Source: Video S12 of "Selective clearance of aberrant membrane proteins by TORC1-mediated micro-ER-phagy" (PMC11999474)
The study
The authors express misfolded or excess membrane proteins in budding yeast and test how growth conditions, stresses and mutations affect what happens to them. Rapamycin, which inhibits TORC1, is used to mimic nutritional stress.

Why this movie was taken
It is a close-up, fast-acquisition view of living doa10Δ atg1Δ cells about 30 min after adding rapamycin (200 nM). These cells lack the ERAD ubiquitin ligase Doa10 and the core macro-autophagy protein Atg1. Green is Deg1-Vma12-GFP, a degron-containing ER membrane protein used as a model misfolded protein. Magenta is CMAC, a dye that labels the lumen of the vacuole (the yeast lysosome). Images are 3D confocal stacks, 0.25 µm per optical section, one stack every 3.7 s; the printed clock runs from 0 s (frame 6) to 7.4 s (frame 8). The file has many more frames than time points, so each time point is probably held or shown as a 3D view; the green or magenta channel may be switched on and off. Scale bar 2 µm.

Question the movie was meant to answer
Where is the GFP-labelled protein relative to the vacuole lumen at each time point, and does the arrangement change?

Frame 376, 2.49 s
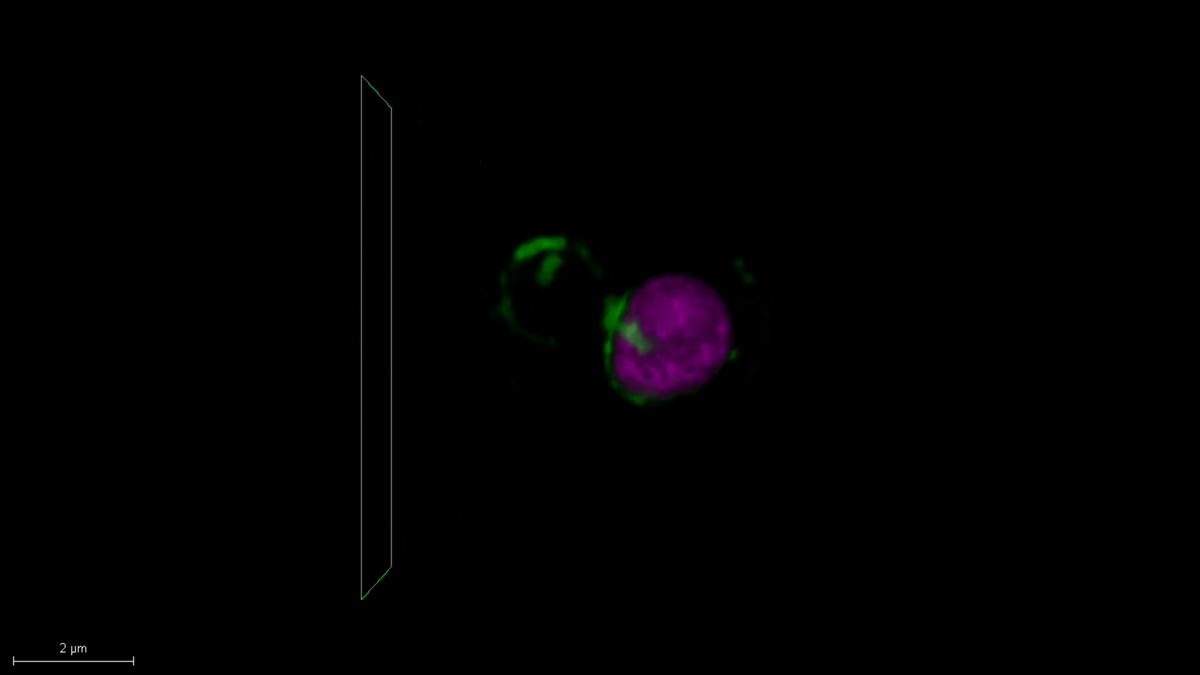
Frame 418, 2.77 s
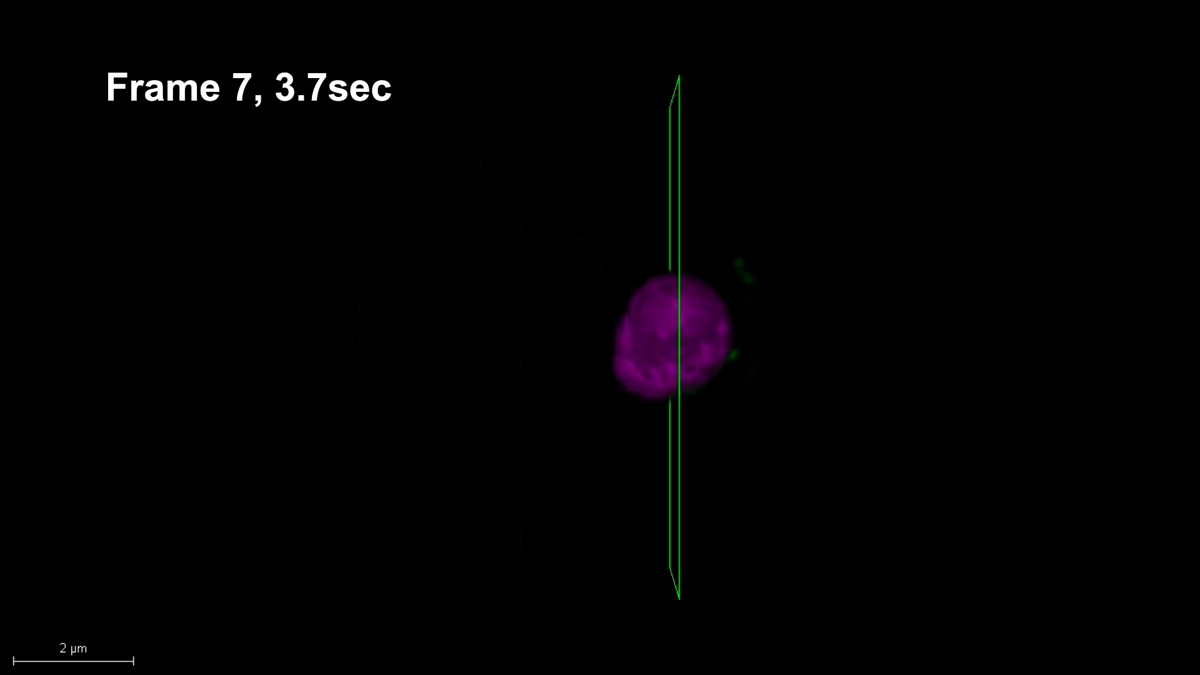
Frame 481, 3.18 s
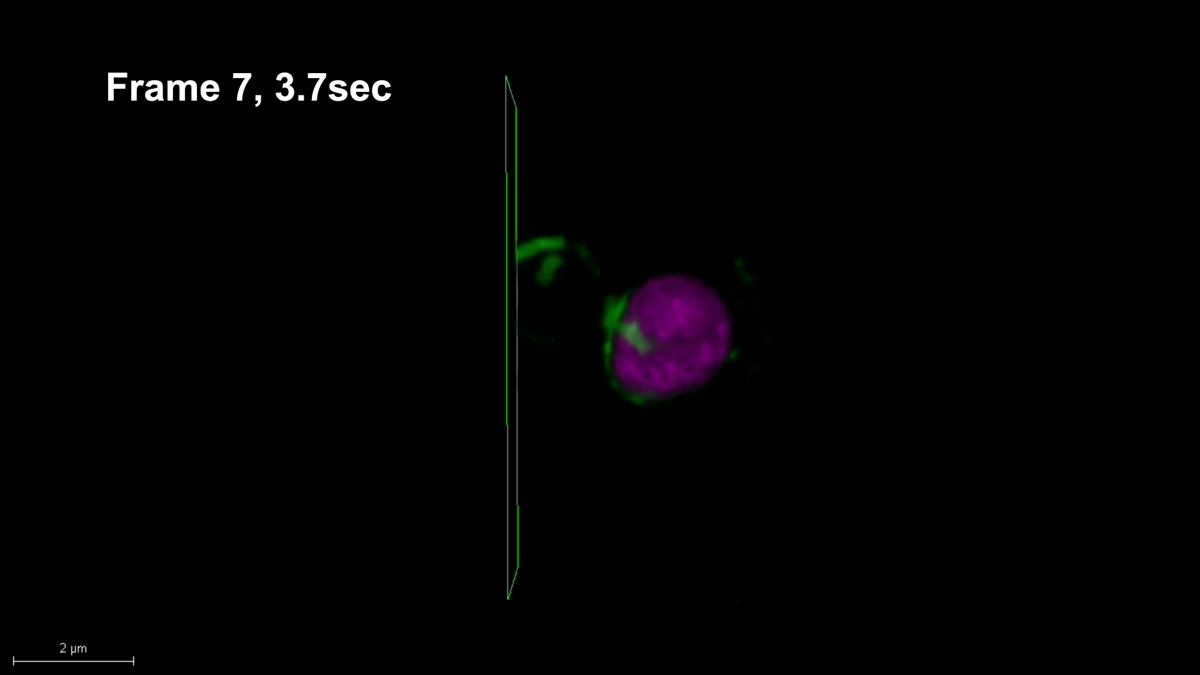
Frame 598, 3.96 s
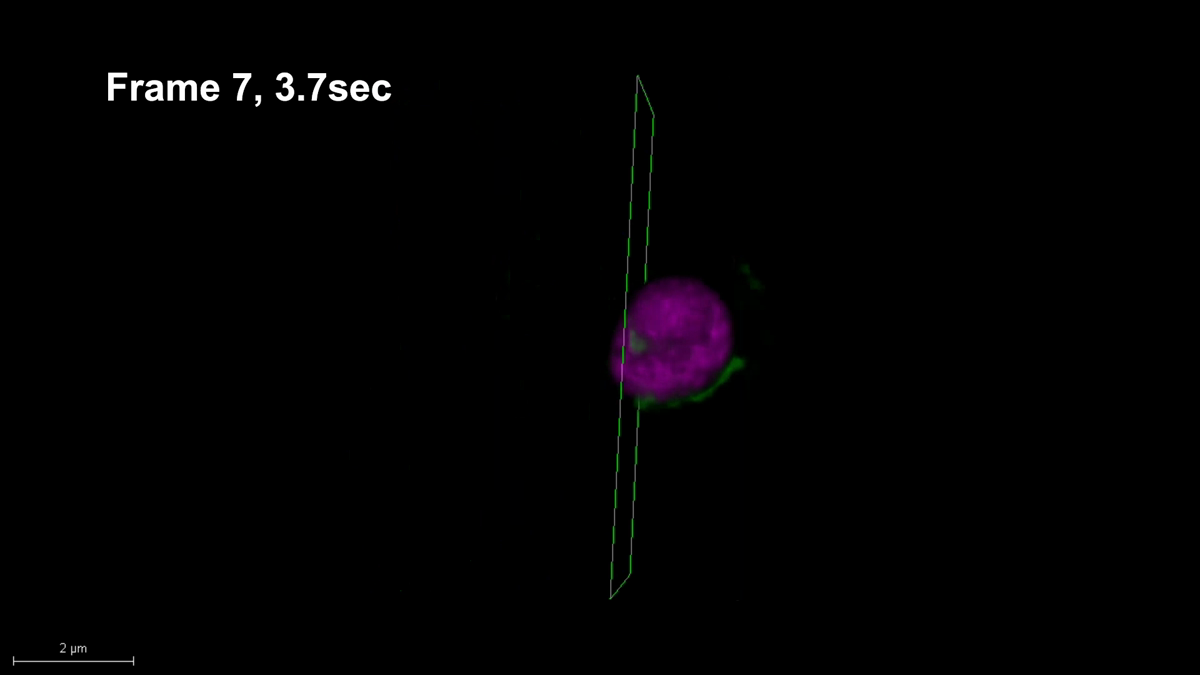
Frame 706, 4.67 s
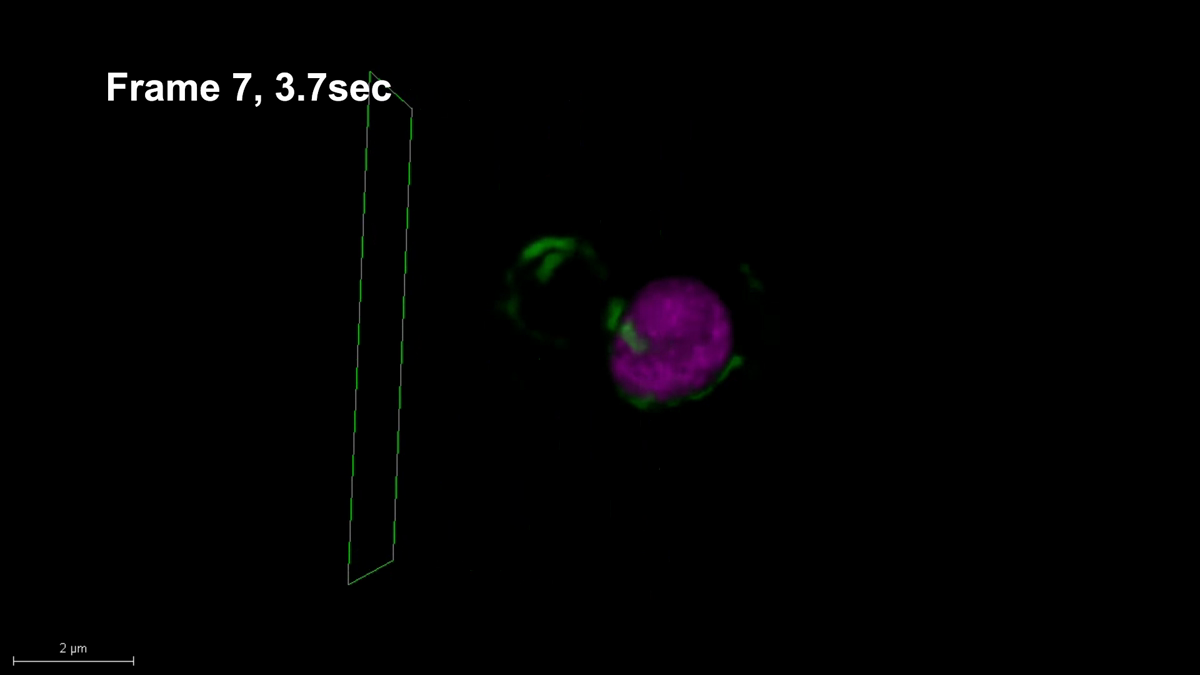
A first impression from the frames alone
Deg1-Vma12-GFP appears across the vacuole edge as a tapering projection, then as a compact body with a tail, in successive stacks without Atg1. At 0 s GFP is visible only around the lumen. At 3.7 s a projection about 0.7 µm long overlaps CMAC. At 7.4 s it is replaced by a body about 0.3 µm across with a faint inward tail, separated from the strip by a rim with little GFP. Both forms remain after most of the strip is cut away and from two view angles, so they are not the strip's edge. The order fits a microautophagic fold that narrows or shortens within seconds, without macro-autophagy. With only three stacks, undersampled depth and CMAC that was never cut, ER lying on the near surface remains possible, and closure is not shown.

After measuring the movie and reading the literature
Yeast ER protein overlapping the vacuole within seconds
In one yeast cell, a misfolded ER protein appears over the edge of the vacuole as an elongated patch and, 3.7 seconds later, as a separated patch; the authors already show this same event as uptake by vacuole infolding, but the movie alone cannot show that the patch is inside or sealed off.

What cannot be settled comes first: without raw side-on slices or a membrane marker in this cell, the movie cannot show that the GFP is inside the vacuole, enclosed, or cut off.

In the one cell filmed, lacking Doa10 and Atg1 and half an hour into rapamycin, an ER protein appears within the vacuole's outline in two of three stacks. At 0 s GFP lies around the vacuole; at 3.7 s a 0.57 by 0.31 µm body reaches 0.50 µm inside the CMAC outline; at 7.4 s a 0.33 by 0.26 µm body with a faint tail remains. At 7.4 s GFP falls almost to background between strip and body.

Three results narrow the first reader's account. The same cell already has a 0.42 µm GFP spot over this shoulder one stack earlier; it gives way to the strip before the larger body appears. The change to a compact body is partly display: in the parent movie and Figure 4D it is still an elongated wedge. The dark CMAC notch is present while GFP is drawn and gone when GFP is clipped away (0.85 and 0.89 becoming 1.06 and 1.09; random placements about 0.98-0.99).

Depth stays open. On tilting, the body moves with the visible CMAC texture, so it is on the near side, which fits both infolding and ER resting on the surface. The body dims CMAC less than the limb strip does in front view, but in tilted views the limb dims it as weakly, so I no longer count this as evidence for embedding. GFP elsewhere in the cell vanishes through the parent movie while vacuole-associated green rises, so fading, rescaling or a shifting section must be considered.

Infolding is still the best single reading, about 50%. One of four other-cell movies opened shows a membrane fold followed by a lumenal spot within 5 s, without a GFP channel. None of the four shows the same GFP projection; one of these had the same treatment and GFP. The paper's own counts, with more invaginations under rapamycin and few without Vps27, are its main support.

None of this is new. The paper prints these time points as Figure 4D, marks them in Figure S3C, and times such events at 8.8 s, with 42 events in 130 cells; Figure S2 shows the related controls. Atg-independent uptake of ER whorls by vacuole invagination was reported earlier (PMC4163648). What is left is one early spot in one cell, as easily explained by a change of section as by a reversible attempt.

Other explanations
1. ER lying on, or in a groove of, the near vacuole surface, entering the sampled stack as the cell or focus moves (about 32%). For: near-side parallax; no CMAC void with GFP clipped; spot present, absent, present in S11 frames 5-7; the nuclear ring opens and disappears through S11. Against: CMAC area stays about 12,000-12,900 px and its centre moves within about 6 px, so large drift is not seen. Not excluded.
2. Bleaching with rescaled display, or CMAC leaking into green (about 15%). For: in S11, green away from the vacuole falls from 2042 to 0 (thousand grey units) while green inside its outline goes from 0 to 706 at frame 9; in S3 lumenal green grows as grain while nuclear ER fades. Against: the 3.7-7.4 s body is bright and local, not lumen-wide. No single-label control was available. Stronger for S11 frames 9-12.
3. Piecemeal nuclear microautophagy (about 3%). For: site at the nucleus. Against: PMC4163648 describes core Atg need, probably for closure, and this cell lacks Atg1; an initial bulge is not excluded.

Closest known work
PMC11999474 (source; opened, passages): same cell, frames and interpretation.
PMC4163648 (opened, passages; nearest outside paper): ER whorls enter the yeast vacuole by membrane invagination without core Atg proteins, with EM showing whorls still joined to cortical ER; differs in ER stress (DTT), whorls, and no seconds-scale sequence in passages read.
PMC7542719 (opened, passages): ESCRT in yeast microautophagy after TORC1 inactivation; cargo is vacuolar membrane protein.
PMC6744375 (not opened; abstract opening): TORC1 restrains microautophagy through Vps27.
PMC6838186 (not opened; abstract opening): ESCRT-III piecemeal micro-ER-phagy in mammalian cells, with LC3 lipidation.
Left as new: only the spot one stack before the clip, in 1 cell, of unproven meaning.

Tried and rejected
CMAC void under GFP with green clipped: none beyond random placements in 4 of 4 view/time pairs; a small void would be hard to see in a projection and no positive control for one was available, so this does not refute embedding. CMAC dimming as a depth test: dropped as non-discriminating, because tilted limb pixels dim as weakly as the body. Parallax: near side only; two 0 s features failed (score 0.00) and several 0 s points lay on no GFP, so 0 s green parallax is unused; some CMAC points barely moved. First crops in a check cut off the left of the vacuole. Frame 376 was not decoded (377 used). Control movies were judged by eye in sampled frames, not counted.

